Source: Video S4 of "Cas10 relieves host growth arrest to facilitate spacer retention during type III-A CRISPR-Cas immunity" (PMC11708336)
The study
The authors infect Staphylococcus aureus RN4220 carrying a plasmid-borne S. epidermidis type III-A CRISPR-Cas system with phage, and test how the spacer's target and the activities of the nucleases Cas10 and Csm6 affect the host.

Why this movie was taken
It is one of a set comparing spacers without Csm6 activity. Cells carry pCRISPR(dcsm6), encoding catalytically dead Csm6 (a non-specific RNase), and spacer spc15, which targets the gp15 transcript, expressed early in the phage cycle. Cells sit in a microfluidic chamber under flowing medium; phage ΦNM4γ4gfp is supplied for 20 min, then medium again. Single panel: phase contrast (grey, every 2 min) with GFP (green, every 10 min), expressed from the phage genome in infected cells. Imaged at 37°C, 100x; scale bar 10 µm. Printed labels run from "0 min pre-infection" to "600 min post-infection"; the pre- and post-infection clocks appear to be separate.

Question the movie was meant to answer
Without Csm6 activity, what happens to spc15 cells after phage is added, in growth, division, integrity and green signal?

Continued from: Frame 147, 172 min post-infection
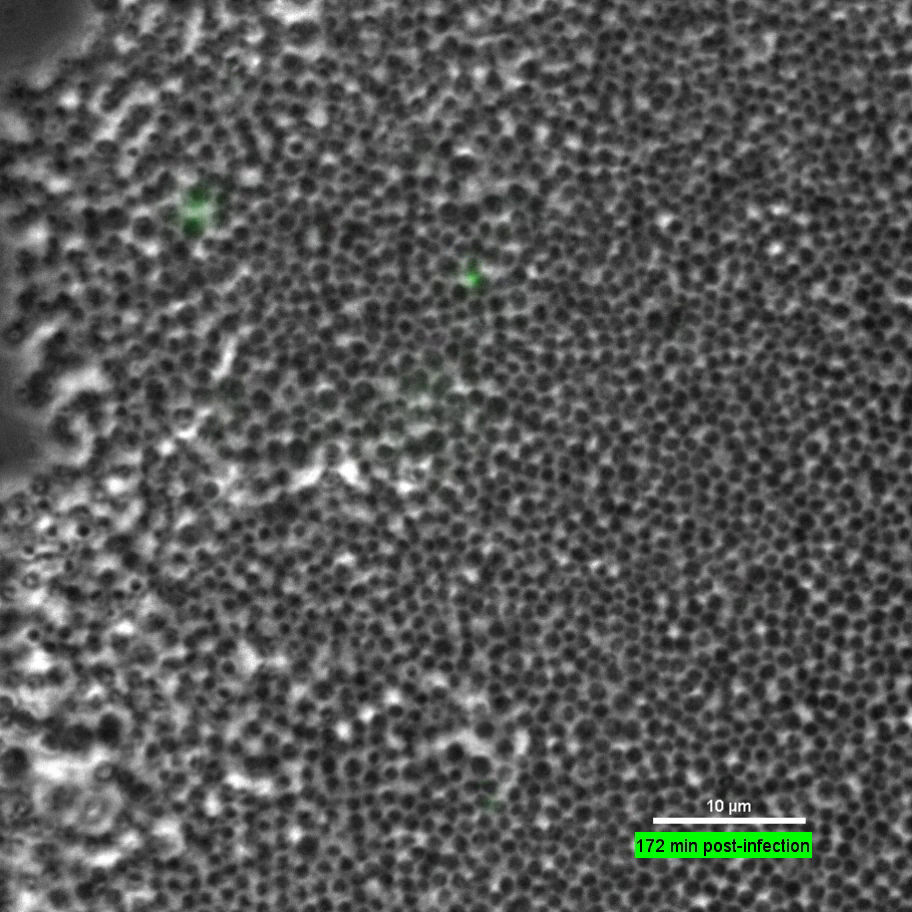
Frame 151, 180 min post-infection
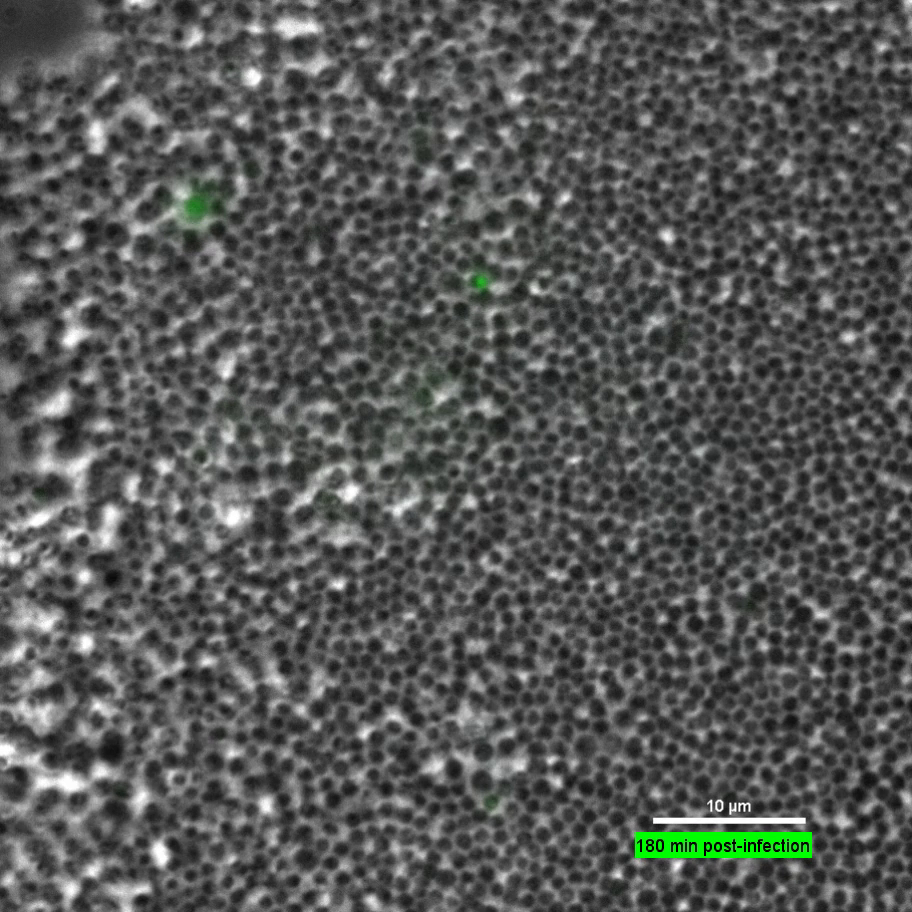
The growing population takes up nearly all the remaining room. Cocci press into the small pocket at the sheet's edge, covering most of it by about 178 min and leaving only a thin cell-free strip at 180. They advance about 2 to 3 µm, probably through division across the sheet pushing packed cells outward. Behind the edge, the bright crease between cell groups breaks up, mostly in the last 2 min, as cocci shift into it. Cells there remain stacked and blurred, whereas most cocci in the flatter sheet still look dense, round and intact.

GFP stays in the same few sites. The compact reporter persists with unlit neighbours, and the larger positive near the edge is again a compact, strong signal, so its widened look probably came from defocus or from older GFP data overlaid on moved cells. It now carries about twice the GFP it had at 2 h, so this one cell has probably gone on expressing phage genes without dividing or bursting. Other traces are too faint to count as new infections. Three hours after phage, phage expression still appears contained without Csm6 activity.

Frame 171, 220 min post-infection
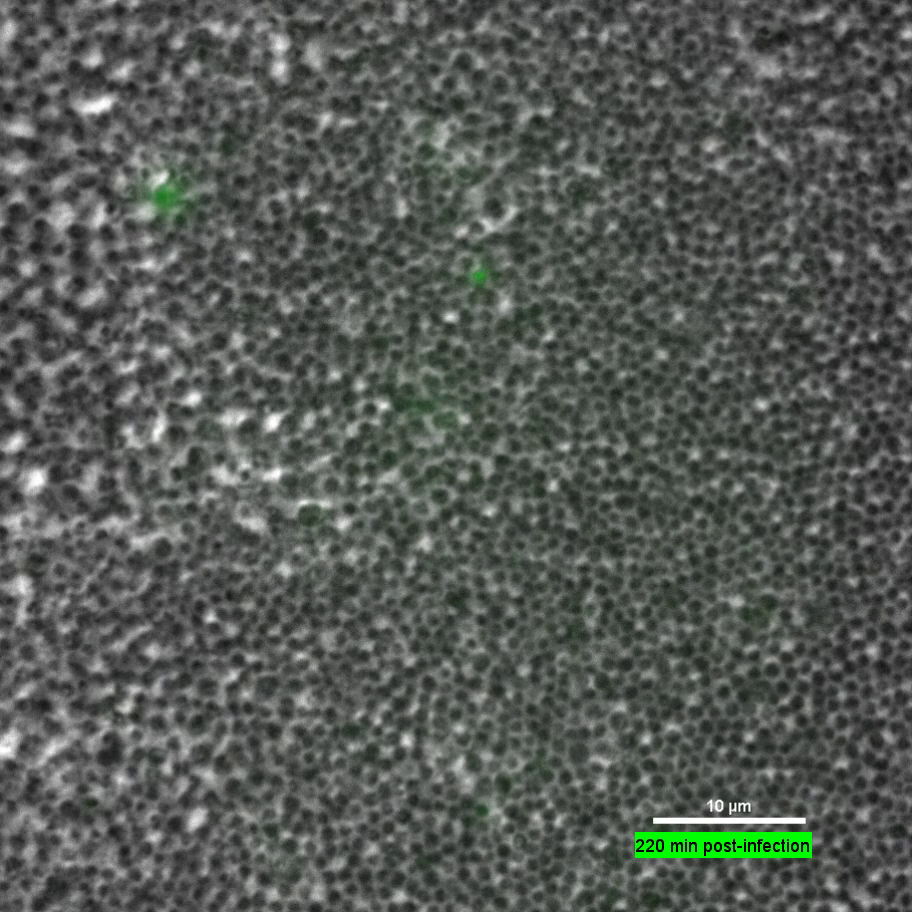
The cocci have become fully confluent, and continued growth now shows mainly as outward displacement and stacking. They cover the last cell-free patch at the sheet's margin by about 200 min. The larger GFP-positive cell near that edge is carried about 2 µm outward, while the compact reporter deeper in the sheet barely moves, as expected if cells added across the sheet push the margin most. Cells near the margin stay blurred and overlapped, but no gaps or lysis front open up.

Both bright reporters persist, the compact one somewhat dimmer, without clear GFP-positive daughters. A dim positive coccus, larger than its neighbours, also stays undivided for at least 25 min, perhaps arrested after phage expression.

A faint, diffuse GFP-channel haze builds across the densest part of the sheet from about 180 to 200 min and strengthens to 220 min. It does not spread out from the bright reporters and follows cell density, so autofluorescence or out-of-focus light from thickening layers is likelier than new infection. In the companion spc15 movie with active Csm6, a similar haze appears once that culture crowds, which supports this reading; weak phage expression in many cells cannot be excluded.

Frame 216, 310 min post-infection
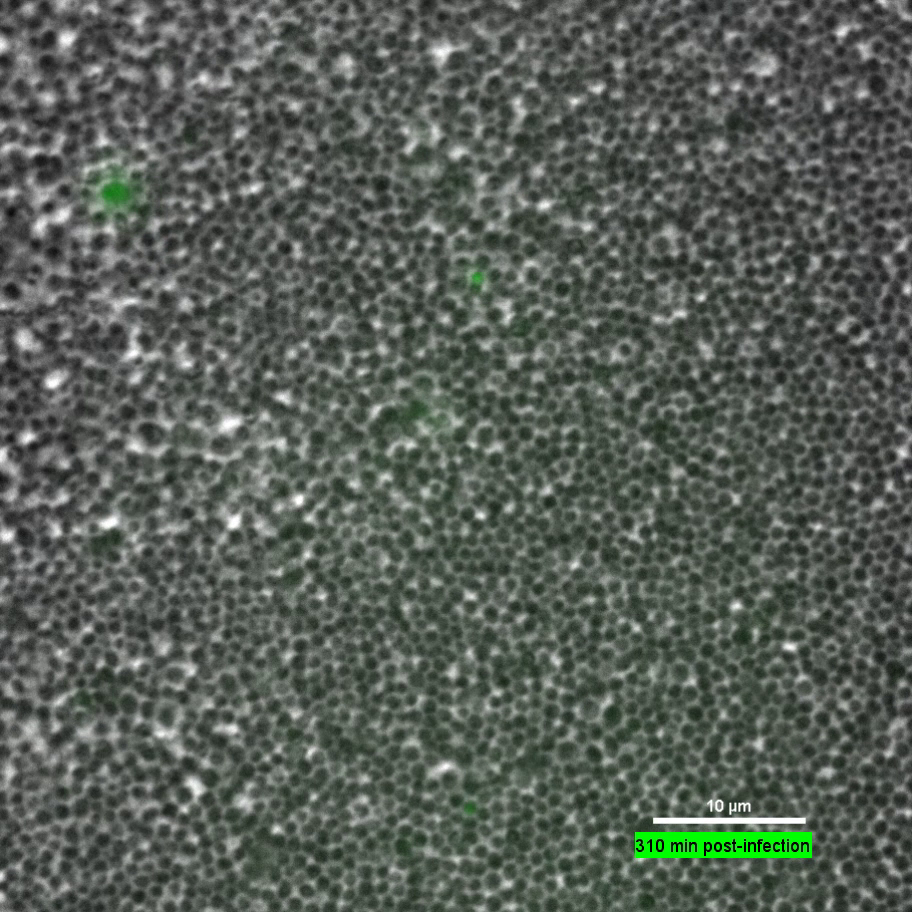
Growth of the packed layer appears to have slowed sharply. The larger reporter near the former margin moves about 3 µm farther from the compact one, which barely shifts. That widens their separation by only about 15% in 90 min, whereas the cocci earlier doubled in about an hour. Crowding, and perhaps poorer nutrient supply deep in the sheet, probably slow division, although cells could also stack or leave the field. Movement is uneven, nearly pausing from about 236 to 280 min and then resuming, as if packed cells yield in steps.

Blurred cells toward the margin now resolve as dense, round cocci, so the earlier mottling was largely stacking or defocus rather than death.

Both bright reporters still hold GFP without clear GFP-positive daughters, and the larger one looks brightest near 280 min, when focus is also better. This favours intact but arrested cells, though why they arrested is unknown. The diffuse haze nearly doubles by about 280 min and then levels off, as the layer stops thickening. It breaks up into no new bright cells, which makes widespread infection less likely. More than five hours after phage, no lysis or outward GFP spread is evident without Csm6 activity.

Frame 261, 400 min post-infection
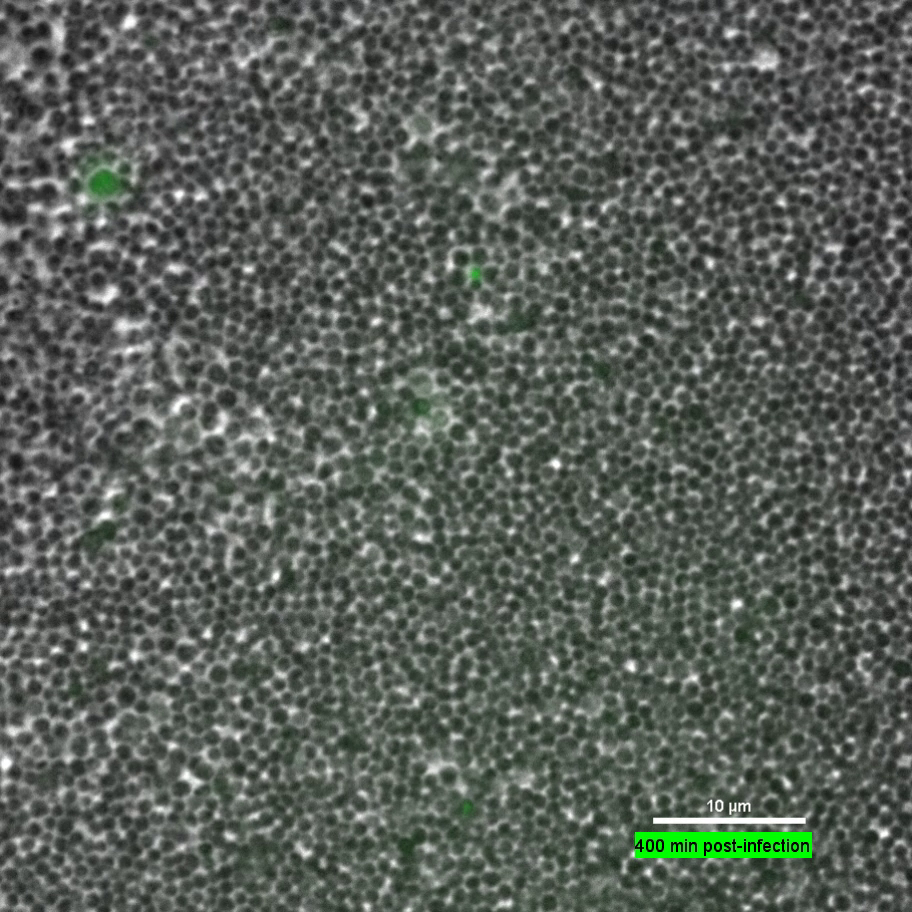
The packed cocci are now almost at a standstill. The larger reporter moves only about 1 µm and the compact one barely shifts, so their separation grows by roughly 3% in 90 min, against about 15% in the previous 90. Division has probably slowed further through crowding and poorer nutrient supply, though growth balanced by stacking or by cells leaving the field would look similar. Neighbours rearrange locally, and more cells toward the former margin settle into a layer of dense, round cocci.

The larger reporter remains a single GFP-filled body, clearly wider than nearby cells. It may have kept enlarging without dividing, although focus affects its apparent size. The compact reporter and several dim positives also persist. With dilution by division now weak, stable GFP could remain without continuing phage expression.

No lysis gaps or new bright cells appear, so phage spread still looks contained without Csm6 activity. However, slow-growing hosts often support phage poorly, making this late stability weaker evidence for immunity than the earlier rapid proliferation.

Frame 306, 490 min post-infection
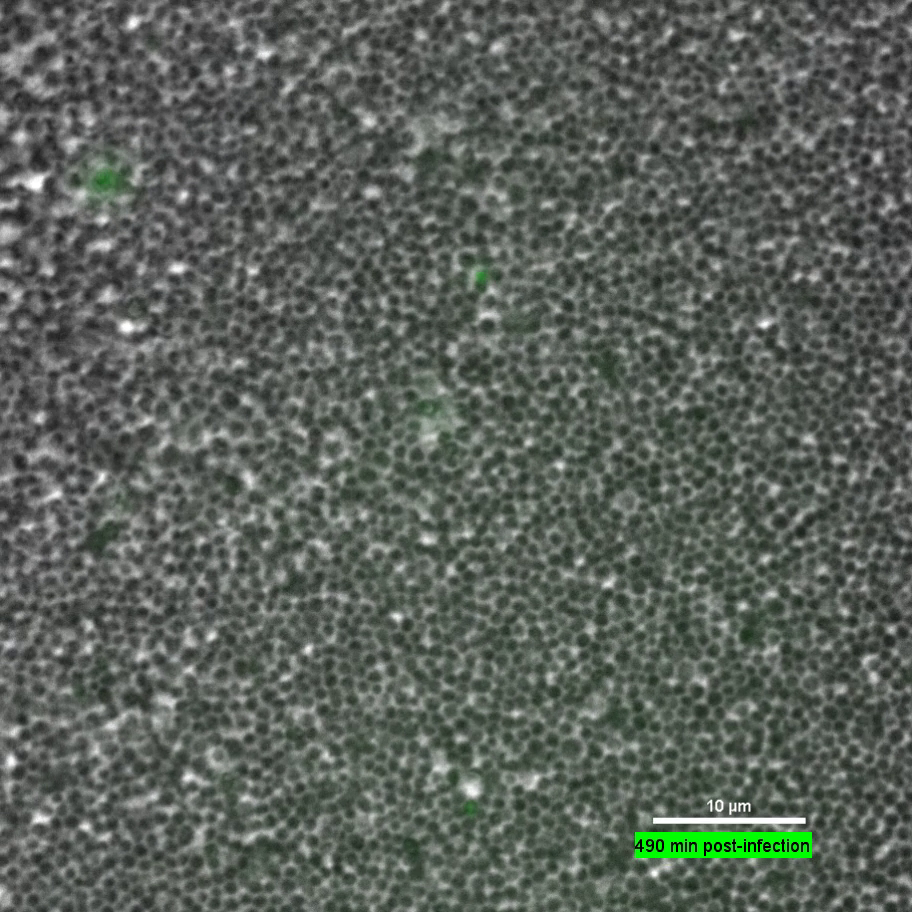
The cocci have virtually stopped expanding: the two bright reporters keep almost the same spacing, changing by about 1% over 90 min, against about 3% in the previous 90. The population now behaves like a crowded, probably nutrient-limited culture near stationary phase. Toward the former margin, the loose patch of larger cocci with wide gaps gradually becomes a tighter, more even layer of small cells. Some may be finishing division with little further growth, as starved bacteria often do, but settling or replacement by cells from another layer could look the same.

The larger reporter dims by about a fifth and the compact one by about a quarter or more, yet each remains a single body with no clear GFP-positive daughters. Since neither has visibly divided, bleaching, protein loss or cells stacking over them explain the fading better than dilution; the latest softening is partly defocus. Dim positives also persist, and no new bright cells or lysis gaps appear. This shows lasting integrity, but adds little about immunity in hosts growing so slowly.

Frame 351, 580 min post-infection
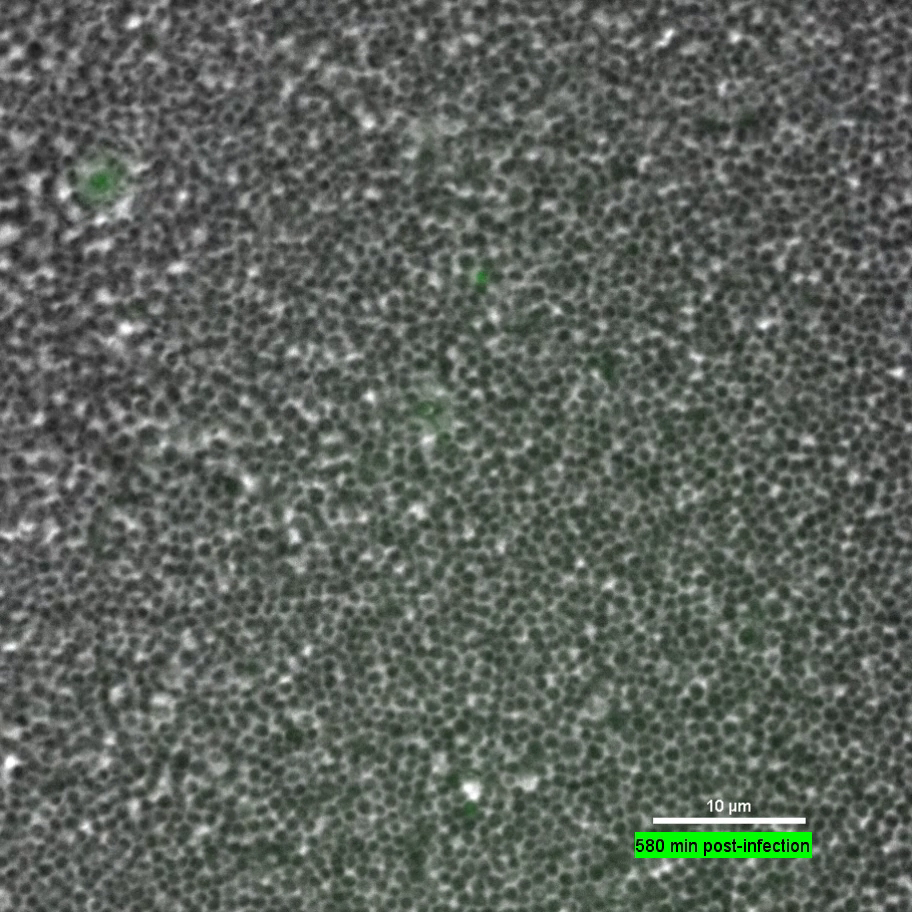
The cocci remain packed and almost static, as expected for a crowded, probably nutrient-limited culture in which division roughly balances cell loss or has nearly stopped. The two bright reporters separate by only about 1% in 90 min. Neighbours shift slightly, but the layer of small, dense cells stays continuous, with no lysis gaps.

The larger reporter still holds GFP as one broad body, and the compact one dims in place, again without clear GFP-positive daughters. A dim positive patch toward the former margin fades, mostly by about 520 min, and leaves no gap. With so little growth, bleaching, slow GFP loss or cells moving out of focus explain this better than dilution; quiet loss of single cells beneath the layer cannot be excluded.

No new bright cells appear. Nearly ten hours after phage, the population has outlasted exposure without Csm6 activity. The strongest support for containment remains its early rapid growth; why the persistent reporters did not visibly divide is unresolved.

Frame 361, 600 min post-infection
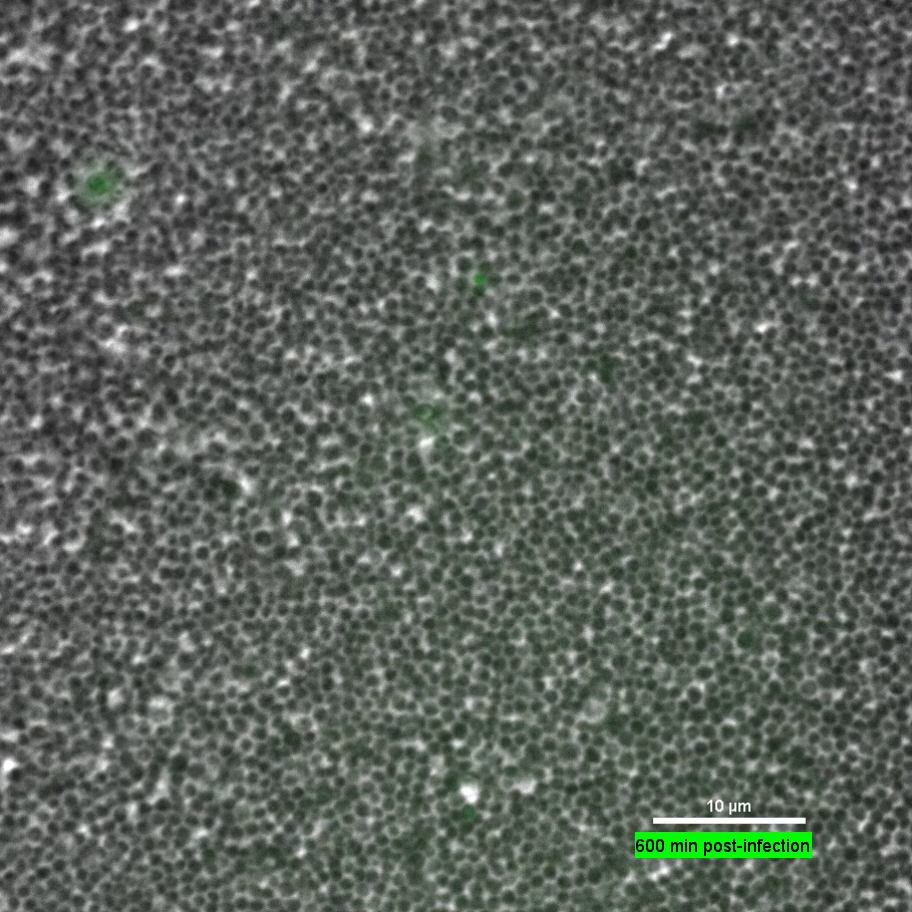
The cocci did not visibly change over these last 20 min: the two bright reporters keep their spacing to within about 0.3%, and the whole layer shifts together by a fraction of a micrometre, which is stage or sheet drift rather than growth. The population ends as a continuous layer of small, dense, intact cells, probably held near stationary phase by crowding and limited nutrients. Both reporters and a dim positive near them keep their GFP without clear daughters, and no new bright cell or lysis gap appears.

Over the whole movie, spc15 cells without Csm6 activity kept dividing after phage, filled the chamber and stayed largely intact, while GFP remained in a few cells. This fits early gp15 recognition letting Cas10 clear phage DNA before it harms most hosts. The movie alone cannot show how many cells were infected, or whether the lasting reporters are arrested, dead but intact, or viable.

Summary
*S. aureus* carries a type III-A system in which, from other work, Cas10-Csm recognises a phage transcript and Cas10 attacks phage DNA; for early transcripts this DNase activity alone can protect the cell (PMC12931967). Csm6 here is catalytically dead. Sparse cocci multiply steadily into attached clusters over nearly 2 h before phage. Growth slows to about a third of its rate during the 20 min of phage supply, then resumes: numbers rise by at least 60% between 60 and 102 min, and a nearly continuous sheet forms. Growth then pushes the sheet outward, with one sudden surge at 138–140 min, until it is confluent by about 200 min. Expansion slows sharply by 310 min and almost stops after 400 min, probably from crowding and limited nutrients. Phage-encoded GFP first appears near 40 min in scattered cells, peaks in area near 80 min and then mostly fades. A few compact or enlarged reporters persist to 600 min without visible GFP-positive daughters, one brightening for hours. A single coccus in a slow cluster turns into a hollow remnant by about 120 min, but no spreading lysis or outward GFP wave appears.

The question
Without Csm6 activity, spc15 cells keep growing and dividing after phage, the population stays largely intact, and GFP remains in a few cells. The evidence is strongest from 60 to 122 min, when cells proliferate rapidly without gaps opening; 172 to 310 min show GFP still not spreading, and 600 min shows lasting integrity. The companion movies sharpen this: with the same dead Csm6 but spc36 or spc47, most cells turn strongly GFP-positive by 60 min and many later lyse, so this host and phage can sustain a full infection. With spc15 and active Csm6, cells stay nearly GFP-free but expand more slowly for the first 1 to 2 h after phage; in the Cas10 HD-mutant spc15 movie most clusters hardly grow for hours. Together these favour early gp15 recognition with Cas10 DNase clearing phage while cells keep dividing. Phage dose and cell density may differ between movies. For individual cells the answer is partial: dark cells may be uninfected or may have cleared phage early, and the persistent reporters may be arrested, dead but intact, or viable.

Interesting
1. A few GFP-positive cells persist for hours without clear daughters; the larger one roughly doubles its GFP from 120 to 180 min and looks brightest near 280 min, so it probably kept expressing phage genes without bursting. Cas10 activity, phage proteins or late recognition might have arrested it. I am fairly sure these cells persist, but unsure of arrest or cause. Test by sorting GFP-positive cells for regrowth, viability staining and phage DNA measurement, with Cas10 nuclease mutants.

2. Growth checks itself for about 20 min exactly while phage flows, then recovers (0–30 min). The spc15 movie with active Csm6 and the spc47 movie without it also slow at this time, so the change of fluid or phage binding is likelier than the CRISPR response. I am confident of the pause, not of its cause. Test with a phage-free mock switch of the same fluid.

3. The packed sheet surges across a 4 to 5 µm channel within 2 min (138–140 min), too fast for local division. Growth pressure may build until cells slip or the roof yields. I am confident of the surge, less so of the mechanism. Test with faster imaging, flow changes and uninfected cells in stiffer chambers.

